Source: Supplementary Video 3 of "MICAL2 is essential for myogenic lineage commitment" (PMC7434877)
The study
The authors examine the actin-modifying enzyme MICAL2 in skeletal, smooth and cardiac muscle differentiation, including mouse embryonic stem cells (mESCs) made to overexpress Mical2 with a retroviral vector.

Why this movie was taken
It is the sham control, mESCs transduced with an eGFP vector instead of Mical2 (the supplementary legend words this ambiguously, but calls it the Sham line). Embryoid bodies were made in hanging drops, kept in suspension, then plated on gelatin and filmed at day 11 of cardiac differentiation. Companion movies show two Mical2-overexpressing lines. The images look like plain transmitted light with a brownish tint; no fluorescent marker is displayed. Six independent clones were recorded for 60 s; the first and last frames show different fields, so the file is probably several clips joined together. Many frames are duplicates. No scale bar or clock; playback speed is uncertain. The black side bars and "clideo.com" mark come from video editing.

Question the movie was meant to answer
What contractile activity, if any, do the cells in each field show, where is it, and with what timing?

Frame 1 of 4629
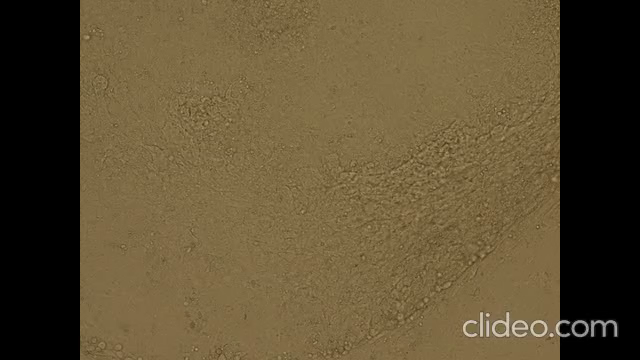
This is the outgrowth of a plated embryoid body: mouse embryonic stem cells that were aggregated in hanging drops, began forming all three germ layers, then attached to gelatin and spread. By day 11 such cultures usually contain patches of immature cardiomyocytes among fibroblast-like, endothelial and other cells. In those patches, pacemaker-like cells depolarise spontaneously, gap junctions pass the excitation on, calcium enters and is released inside the cell, and sarcomeres shorten, so a connected patch twitches together and tugs passively on its neighbours. MICAL2 oxidises actin and thereby promotes SRF/MRTF transcription, which supports muscle genes; this eGFP sham line shows how far differentiation goes without added Mical2.

Here the cells have piled into a thick, broad band, with elongated contours running roughly along it and rounded, perhaps loosely attached or dying, cells lining its outer margin. A flatter, thinner sheet spreads inside the band, with smaller dense clusters within it. The band is a plausible home for cardiomyocytes, since beating areas often lie in multilayered regions, but unlabelled transmitted light cannot identify them, and aligned stromal cells could look the same. One still frame cannot show contraction; the test is whether any region shortens and relaxes repeatedly, and whether separate regions do so in step.

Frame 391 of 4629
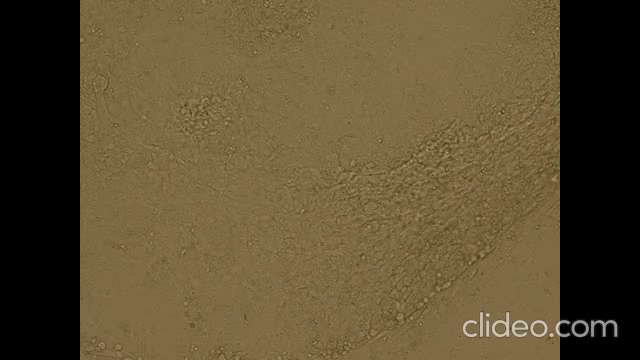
The band does beat: a stretch along its inner edge shortens and recovers at least six times in this interval, in twitches too brief to last from one sampled moment to the next. At each twitch, cells on both sides along the band are drawn toward one place at its inner edge, by about two to three pixels and so less than a cell's width, and they are back at rest eight frames later. The rounded cells along the outer margin and the empty sheet hold still, so the movement belongs to the tissue and compression cannot explain it.

Inward pull from both ends with full recovery is what a coupled patch of cardiomyocytes would produce, as calcium rises, sarcomeres shorten and stretched neighbours help pull it back. Some twitches fall only 16 frames apart and others are separated by more than a hundred frames without a sampled twitch; many beats were probably missed, so no rate follows. The small dense cluster in the flat sheet also twitches, twice, at moments when the band is relaxed. It may be a second beating centre, without added Mical2 in either.

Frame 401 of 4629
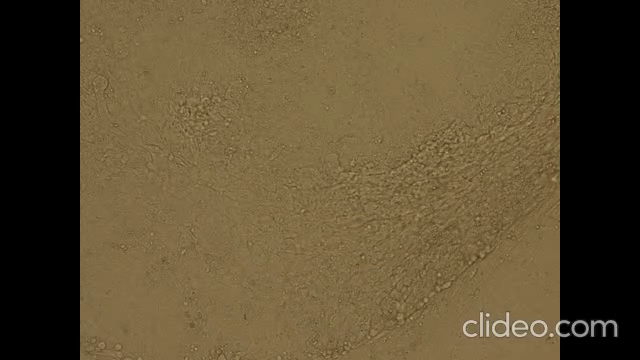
The two beating centres part company over these ten frames: the small dense cluster in the flat sheet shortens and relaxes while the thick band rests. The cluster's outer cells are drawn slightly toward its middle and have returned by the end of the interval, whereas the rounded cells, granules and bright cell in the band keep their spacing, so nothing pulls the band along its length or across it.

The band's stillness is therefore a pause between its beats and says nothing against muscle there. The cluster firing during that pause suggests that the cells between them do not carry excitation quickly, so each group probably follows its own pacemaker-like cells, or one follows the other after a delay. The cluster's movement is only about one pixel, and the thin sheet around it yields little, as a small group of cells pulling on flat, well-attached neighbours would produce.

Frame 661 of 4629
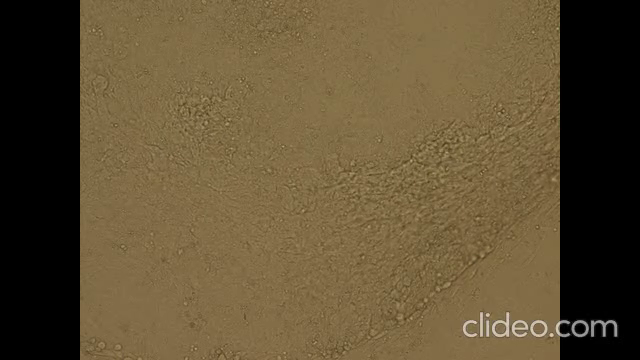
The outgrowth keeps beating from two places. The inner-edge patch of the thick band contracts strongly at least three times more, with two weaker displacements between that were probably caught while shortening or relaxing. The small dense cluster in the thin sheet contracts at least three times, its rim moving toward its centre from all sides. The sheet and the band's outer margin hold still throughout.

No sampled moment shows both groups strongly contracted. Three times the cluster is shortened 16 to 48 frames after the band, which could be independent firing or slow, delayed conduction through the sheet; moments this sparse cannot decide. The band's cells therefore include contractile tissue that is coupled well enough to pull from both sides at once, most likely cardiomyocytes, although no marker identifies them. Gaps between detected beats vary from 16 to about 56 frames, so the band's rhythm is either faster than can be followed here or irregular.

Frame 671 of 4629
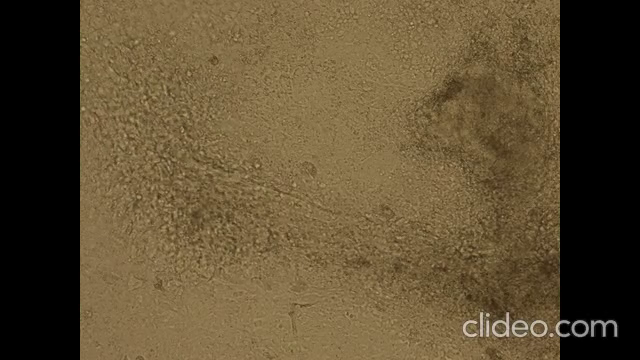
The recording cuts here to a different outgrowth, perhaps another clone of the sham line, so the abrupt change is not tissue remodelling and the rhythm of the first field cannot be carried over to this one. These cells have built much thicker tissue: a dark, multilayered mass, probably the remains of an embryoid body core, continues into a ridge of packed cells that leads to a second, looser cell-dense region. Elongated cells or fibres run along the ridge's inner edge, and a thin sheet fills the space between. The mass is dark because depth scatters and absorbs light; it may also hold dying cells in a poorly oxygenated interior.

Such thick regions are plausible sites for cardiomyocytes, and the ridge could carry force or excitation between them if its cells are coupled. Across the few moments since the cut, the mass, the fibres and isolated rounded cells keep their spacing, so no twitch is resolved, but this is too brief to rule out beating.

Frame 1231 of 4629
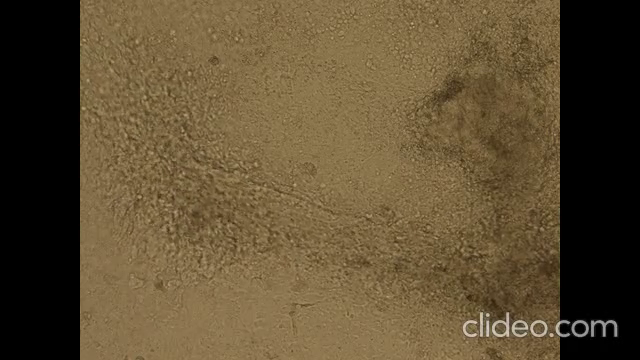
The looser cell-dense region and the ridge beat repeatedly and together form one contractile strip. The looser region is sampled shortened more than ten times, its cells drawn inward by two to three pixels and relaxed again at the next moment. The ridge near its dark lower end shortens in at least eight of the same beats, its cells sliding along the ridge toward the looser region. The dark upper mass, the thin sheet between and the isolated rounded cells stay still, which rules out compression or stage movement.

Runs of twitches 24 frames apart fit a steady beat about every 25 frames, so many beats must have fallen between samples. Within a beat the two ends are slightly out of step: at some moments the ridge is fully drawn in while the looser region is still moving along it, and at others the looser region is shortened and the ridge has already let go. That is what excitation spreading through gap-junction-coupled cardiomyocytes would give, probably from the ridge toward the looser region, although the order within a beat is not recorded directly. The dark mass is bypassed, so it is not visibly shortening.

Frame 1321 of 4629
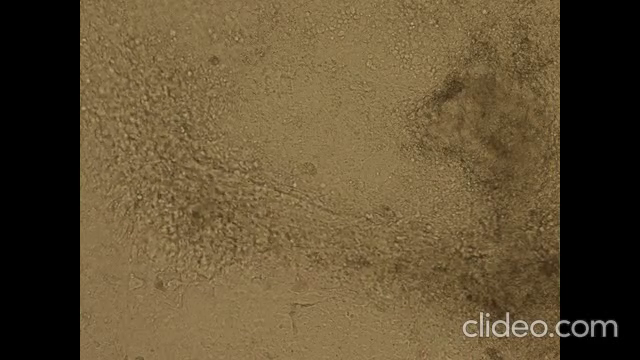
The strip gives one more twitch just before the present moment, caught early or off its peak. Eight frames ago the middle of the ridge and the inner cells of the looser region had both shifted along the ridge toward its dark end; now they are back in place. The blurred fibres and cell pattern of the present moment involve no displacement, so that blur is compression and the tissue is relaxed.

The direction is informative: the dark end of the ridge had hardly moved along its length, while its neighbours were being pulled toward it. If shortening starts at that end and drags the still-slack tissue behind it, the ridge's end would be the place where each beat begins, which is probable but rests on one moment. For the rest of the interval only tiny displacements appear, about every 24 frames. That is expected when a brief twitch returning every 25 frames or so falls between the sampled moments, so the quiet spell need not mean that the tissue stopped beating.

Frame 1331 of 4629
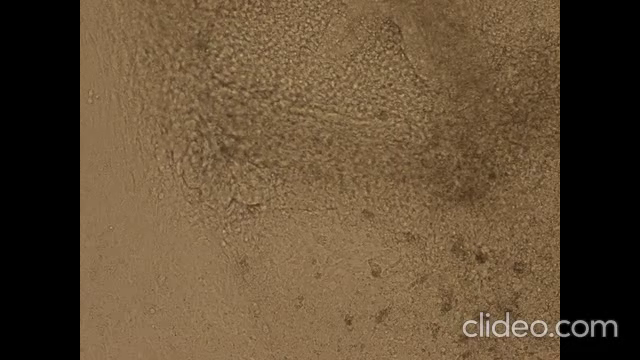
The recording cuts here to a third outgrowth, probably another clone of the sham line, so the change is not tissue movement. The second field ended relaxed, after its last twitch had recovered.

These cells form a more continuous culture: a sheet of small, tightly packed cells, epithelial-like in its cobblestone texture, is bordered by a crowded, multilayered band. Elongated cells or fibres run along the band, which leads into a darker, thicker area. At its outer corner the cells loosen into a net of irregular outlines, and beyond it lies a thin layer dotted with dark, rounded cells or small clumps, perhaps dying or loosely attached.

The band and the thick area are the likelier places for cardiomyocytes, but shape alone cannot identify them. The dark clumps and the thick area hold their places in the few frames since the cut, which is too short to tell non-contractile tissue from a pause between beats.

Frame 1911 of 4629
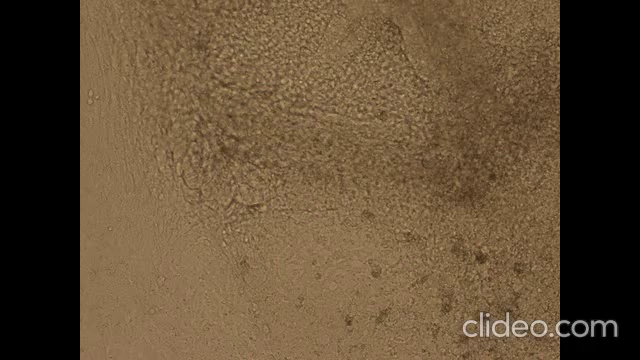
The whole band of this outgrowth contracts rhythmically, in the largest and most regular beating so far. At more than fifteen sampled moments, its outer corner, its middle and the thick area at its far end are drawn toward a centre near the corner by up to three to four pixels, the crowded cells at that centre darken as they bunch up, and everything has largely recovered eight frames later. The dark clumps nearest the thick area are tugged slightly; the thin layer beyond the corner hardly moves.

The twitches come in runs 24 frames apart, separated by stretches where only the relaxing tail is caught, which fits one steady beat about every 25 frames, or some 23 beats in this interval. Each lasts about five frames at half height. The ends are not quite in step: at some moments the corner is strongly pulled while the thick area has almost let go, and at others both pull along the band. Reconstructed from the rhythm, the thick area is probably ahead of the corner, as if excitation travels along the band through coupled cardiomyocytes. Such a sheet-wide, repeated shortening needs many connected muscle cells, here without added Mical2.

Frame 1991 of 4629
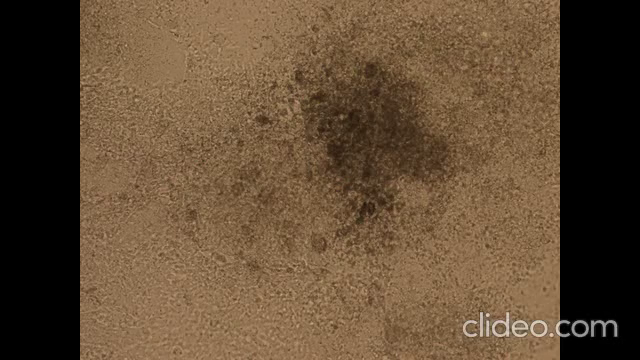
The band of the third outgrowth keeps its rhythm until its clip ends. The outer corner is sampled first in a late, weak stage of relaxation, then strongly pulled in with the thick area hardly moving, and then pulled in again with the thick area joining; the moments fall 24 frames apart, and sharper outlines return between them. The last twitch is cut off before it relaxes. The corner and thick area still being slightly out of step fits excitation running along the band, with one part letting go before the other.

The recording then cuts to a fourth outgrowth, probably another clone. Its cells form a dense, irregular core with dark clumps along its margin, set in a granular, crowded layer that thins outward. The core is probably what remains of the embryoid body, perhaps with dying cells inside. The few frames since the cut are too short to show whether this field beats.

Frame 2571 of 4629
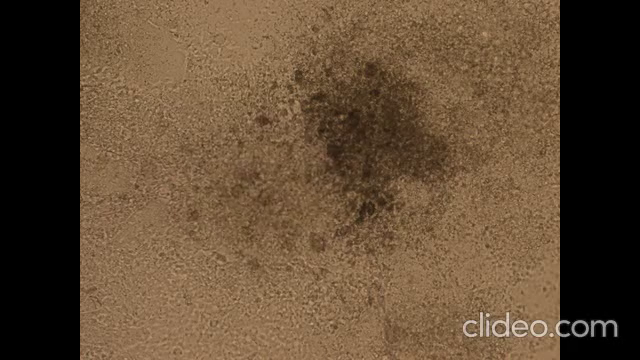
The crowded layer beside the core beats, while the core itself stays still. At eight sampled moments or more the layer's cells are drawn from all sides toward its middle by about one to three pixels, the layer darkens as they bunch together, and they are back near rest at the next moment; a few weaker displacements between fit the start or tail of other beats. At the current moment the layer is shortened again. The core's outline and the clumps along its margin do not shift measurably, nor does the tissue on the core's other side.

The strong twitches lie at multiples of about 32 frames, so the layer probably beats steadily at that interval and most beats are missed between samples. After each one a slight inward pull lingers, as expected when calcium is cleared and stretched tissue recoils more slowly than sarcomeres shorten. The pull dies out at the core's edge, so the core is either too stiff, not muscle, or not excited. Coupled cardiomyocytes in the flatter outgrowth are the likeliest source.

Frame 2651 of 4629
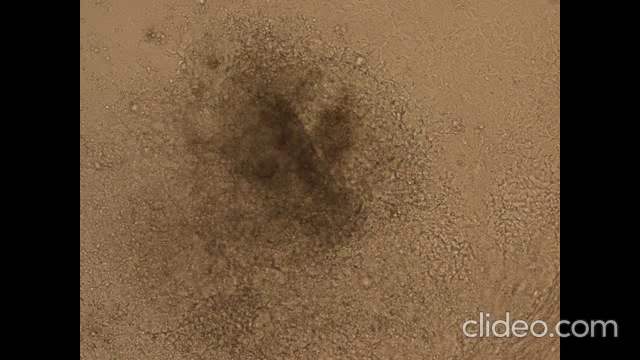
The fourth outgrowth is still beating when its clip ends. The layer beside the core relaxes from the contraction just described, is caught weakly shortened about 32 frames later, and contracts clearly once more after a further 32 frames, relaxing again before the cut. The embryoid body core and the clumps along its margin keep their places, so the force again stays within the crowded layer.

The recording then cuts to a fifth outgrowth, probably another clone. Its cells form a thick mound, blurred probably because it rises out of focus, with a dark oblique ridge separated by a paler cleft from a smaller dense lobe. Refractile cells loosen into a net around it, and elongated, aligned cells lie at a distance, perhaps stroma or muscle. The ridge could be folded embryoid body tissue, and movement across the cleft would be a useful sign of contraction, but the few frames since the cut are too brief to show it.

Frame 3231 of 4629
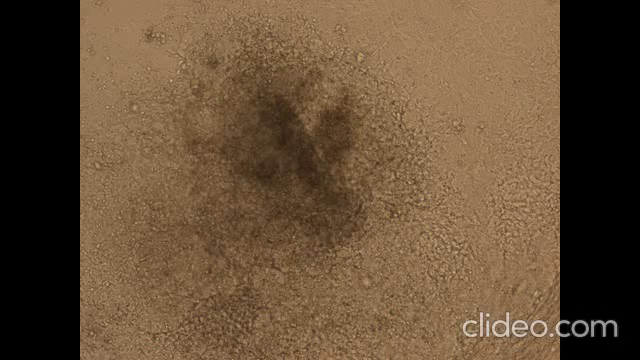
The lobe beats, and it does so regularly. Cells around it, including the refractile cell at the mound's upper margin, the loose net on its outer side and the near edge of the ridge, are pulled toward the lobe by up to about two pixels and then let go, at least ten times. The outer part of the mound moves little and the distant sheet not at all. The lobe darkens with each beat, so this is tissue bunching up, and the fading of the cleft's edge goes with it.

Strong and weak displacements together fall on one steady series about 47 frames apart, a slower beat with long rests. Shortening appears within eight frames, while a small residual pull fades over the next ten to twenty, as expected when calcium is cleared slowly and passive tissue recoils. Even thick embryoid body tissue can therefore deform its surroundings. A small dense patch at the mound's far lower side also twitches faintly, at least three times and never together with the lobe but roughly 25 to 30 frames after one of its beats, so it is a second centre, either separately paced or excited late.

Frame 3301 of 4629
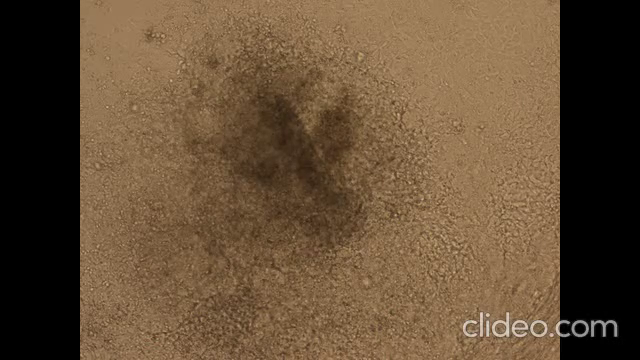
The fifth outgrowth rests for most of this stretch, and its two beating centres show only small movements. The lobe's surroundings draw inward slightly about halfway through and drift back over the following moments, just when the series of beats 47 frames apart calls for the next one; the peak itself probably fell between samples. About 24 frames later the small dense patch on the mound's lower side shortens and relaxes once. The ridge, the cleft and the distant cells otherwise keep their spacing.

The stretch is about one and a half beat intervals long, so long quiet stretches are simply the rests between beats, and they do not argue for silent or immature tissue. The patch again following the lobe by a similar delay suggests that the two may be linked, for instance by slow conduction through poorly coupled cells, though two pacemakers with nearly equal rates would look the same over so few beats.

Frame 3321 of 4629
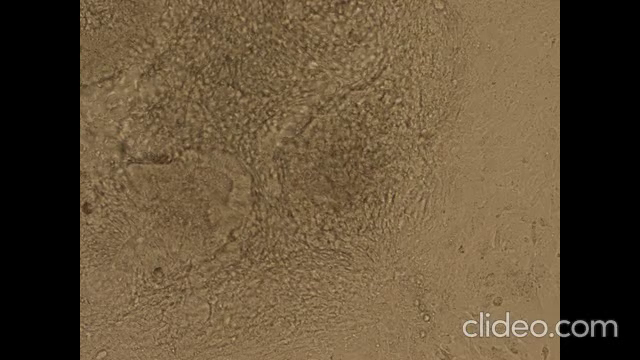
The recording cuts from the fifth outgrowth, which ended at rest, to a sixth, so the new layout is not tissue movement.

Here the cells form a broad multilayer of small, refractile cells, creased by an oblique groove with a denser patch beside it. A smoother, sharply bordered area interrupts the multilayer, and elongated cells curve around it as if aligned by its edge; it may be a cyst or an epithelial-like island, which embryoid bodies often form. At the outer margin, elongated cells give way to a thin, sparse, flat layer, probably migrating stroma.

The dense patch is already contracting as the clip opens. Just after the cut it is dark and compact, with the groove blurred and drawn toward it; eight frames later its cells have spread back out and the groove is sharp again. The island and the rounded cells on the thin layer stay put. A local gathering with quick recovery fits coupled cardiomyocytes, although one twitch cannot show rhythm.

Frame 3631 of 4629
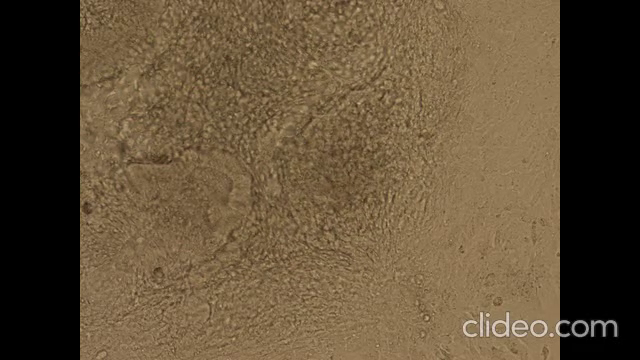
The dense patch beside the groove beats again and again, with at least three strong contractions and several weaker ones caught partway. In each strong one its cells gather into a darker, more compact mass, the groove is drawn toward it and loses its sharp lower end, and the aligned cells on its outer side shift inward, by three pixels or more at the most. By the next sampled moment the cells are almost back in their resting arrangement. Opposite sides converging on one centre cannot be compression.

The patch therefore probably contains coupled cardiomyocytes: excitation raises calcium, sarcomeres shorten and thicken the tissue, and the stretched surroundings help pull it back as calcium falls. Strong and weak displacements together fit one beat about every 36 frames, with the patch at rest for most of each cycle. The pull reaches well beyond the patch, into the multilayer across the groove, but only faintly into the island and not into the thin stromal layer, so the tissue around the patch either contracts with it or is soft enough to be dragged.

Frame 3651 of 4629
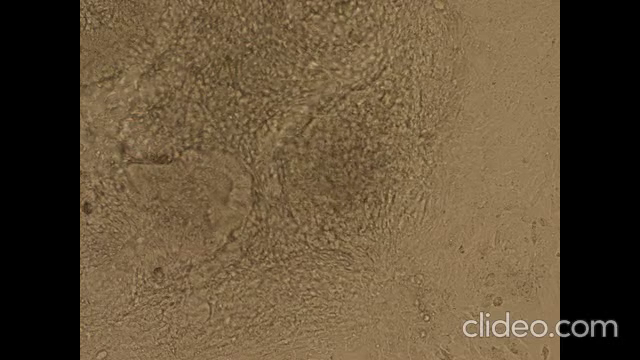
The dense patch beats again, and close sampling brackets the twitch: its cells start at rest, are pulled together eight frames later, and are almost back at rest eight frames after that. At the shortened moment the patch darkens and compacts, the groove's lower end is drawn toward it and blurs, and the aligned cells on its outer side move inward, letting the thinner layer behind them reach closer. The island's far border and the rounded cells beyond stay put.

The same inward pull, arriving about 32 frames after the previous one, supports a rhythmically paced cardiomyocyte patch over a chance distortion. The whole cycle fits within 16 frames: about half a second if playback is near real time, or about 1.5 s if each clip is a 60 s recording squeezed into some 660 frames. Either suits a cardiac calcium transient; the slower reading would not by itself exclude smooth muscle, so the regular repetition is the better argument. Recoil is probably helped by the stretched neighbours, as sarcomeres release when calcium is pumped away.

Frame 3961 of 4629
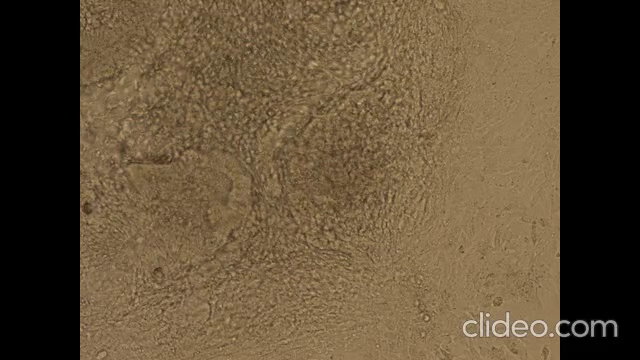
The patch keeps beating, with at least five strong contractions or near-full ones and several weaker ones, each followed by recovery to the same resting shape. In the strong ones its cells gather into a dark, compact mass, the groove's lower end is pulled and blurred, and the aligned cells on the outer side shift inward. The weaker ones fall where the beat series puts the early or late part of a twitch, so they need not be weaker beats. The island yields only slightly and the distant stroma stays put.

Beats come about every 36 frames without visible speeding or slowing, which probably reflects spontaneous pacemaker-like firing spread through gap junctions. Shortening is complete within one sampling step of eight frames, whereas a small residual pull takes around twenty frames to disappear. Fast shortening with slower recovery is typical of heart muscle, where calcium is released quickly and pumped away slowly. The patch contracts for roughly four frames at half height and rests for most of the cycle.

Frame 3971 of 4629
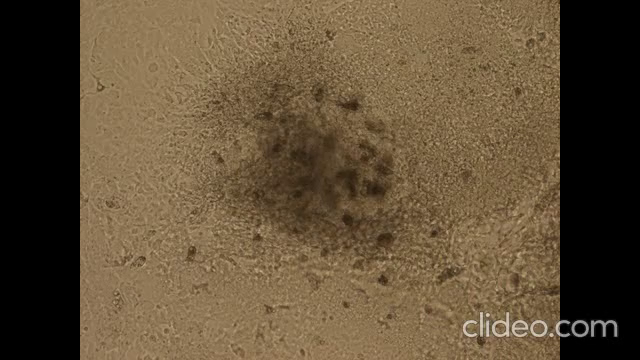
The recording cuts here to a seventh field, so the new layout is not tissue movement, and the beating patch of the sixth outgrowth can no longer be followed. Six clones were recorded, so at least one clone may appear twice, and fields cannot be matched one to one with clones.

This outgrowth keeps a compact, rounded core, probably the remains of the embryoid body, dark because its depth absorbs and scatters light. Dense clumps stud one side and are scattered around it, perhaps dying or loosely attached cells. On the other side elongated cells fan outward into a thin layer, as expected of cells migrating from an attached aggregate, while a finely granular sheet of small, packed cells borders the core elsewhere.

Cardiomyocytes could lie in the core or its crowded rim. The clumps and radiating cells will show any pull, but so brief a view after the cut cannot reveal whether the tissue beats.

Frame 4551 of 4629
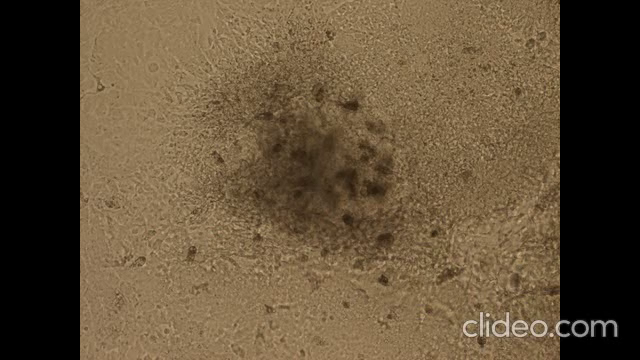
The core of the seventh outgrowth beats. At seven sampled moments the dense clumps on its studded side and the crowded tissue just outside them are pulled toward the core's middle by one to two pixels, the cells at its upper margin are drawn down toward the same point, and all have returned by the next moments. Several smaller displacements fit the tails of other beats. The cells fanning outward on the opposite side, and the packed sheet farther away, hold still.

The strong twitches are mostly 40, 48 or 88 frames apart, which fits a beat about every 43 frames, slightly irregular toward the end. Because the clumps ride inward with the tissue beneath them, they need not be contractile; they act as markers for muscle under or between them, probably cardiomyocytes within the core's studded half and rim. Thick, dark embryoid body tissue can thus contract. The pull is one-sided, so either the fan-side half contains little muscle or it is anchored too firmly to yield.

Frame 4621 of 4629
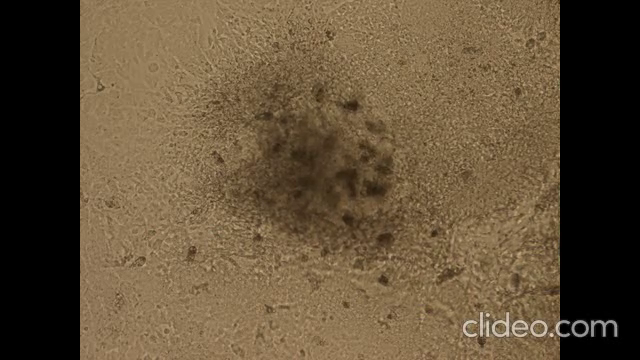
The core beats twice more, about 48 frames apart, the first caught weakly and the second strongly. In the second, just before the present moment, the clumps on the core's studded rim and the tissue outside them are drawn toward its middle by about one and a half pixels, having been at rest eight frames earlier and returning to rest eight frames after the peak. The fanning cells on the opposite side are again not drawn in.

The bracketed twitch fits within 16 frames, like that of the sixth outgrowth, so even a thick core can shorten and recover fast, probably because only a part of it is muscle and the rest yields elastically.

Across this sham recording every field contains beating tissue, whether flat band, crowded layer, lobe or core. Spontaneous, rhythmic contraction therefore arises without added Mical2. The fields differ in how fast they beat and how much tissue joins in, from a small patch to almost a whole band.

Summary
Embryoid body cells attach, spread and differentiate into mixed tissue. Where cardiomyocytes form, pacemaker-like firing and calcium release should shorten sarcomeres, and gap junctions should make neighbouring cells twitch together. None of these molecules is labelled here; only tissue movement can be judged. The recording joins seven fields, and all seven beat: in each, cells are repeatedly pulled toward one centre and recover, while tissue elsewhere in the same field stays still.

In the first field (frames 1 to about 661) the inner edge of the thick band and a small cluster in the flat sheet beat separately. In the second (to about 1321) the looser region and the ridge contract as one strip, and in the third (to about 1977) nearly the whole band does. In the fourth (to about 2645) the crowded layer beside the core beats and the core does not. In the fifth (to about 3305) the lobe beats, with a faint second patch. In the sixth (to about 3965) the dense patch by the groove beats, and in the seventh (to 4629) the studded half of the core.

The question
The movie answers most of it. Contraction is present in every field, local in some and spread along a band in others. Inward convergence, full recovery and steady repetition fit coupled cardiomyocytes, although without a marker their identity is inferred.

The simplest rhythms that fit are one beat about every 25 frames in the second and third fields, 32 in the fourth, 47 in the fifth, 36 in the sixth and 43 in the seventh, or roughly 14 to 27 beats per clip of about 660 frames. If each clip is the full 60 s recording, those are also beats per minute; if playback is ordinary video speed, the true rates are nearly three times higher. For comparison, purified control mouse stem cell-derived cardiomyocytes beat about 43 times a minute in another study [PMC4575154]. The first field's rate could not be determined. Shortening lasts about three to five frames at half height, and where the trace is clearest it is faster than recovery. Only every eighth frame was examined, so most beats were seen once or missed, and beat-to-beat regularity is only approximate.

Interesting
First, some outgrowths hold two beating centres. In the first field band and cluster were never caught strongly contracted together, and in the fifth the faint patch follows the lobe by about 25 to 30 frames. Separate pacemakers or slow, poorly coupled tissue between them would both do this. Calcium imaging at full frame rate, with connexin 43 staining of the tissue between, would tell them apart.

Second, the contraction along the strips of the second and third fields is slightly out of step from end to end, probably because excitation starts at the thicker end and travels. The difference in timing is well supported; the direction is reconstructed from sparse samples. Voltage or calcium mapping would show it directly.

Third, thickness alone does not decide what beats: the fourth field's core is still beside a beating layer, yet the fifth's lobe and part of the seventh's core contract. Stillness could mean no muscle, stiffness or failed excitation. Troponin-stained sections and calcium imaging of dissected cores would separate these. In the sixth field the patch lies near a smooth island that may be endoderm; in mouse embryos, cardiomyocyte specification depends on signals from anterior visceral endoderm [PMC2958120], but one field cannot show a link.

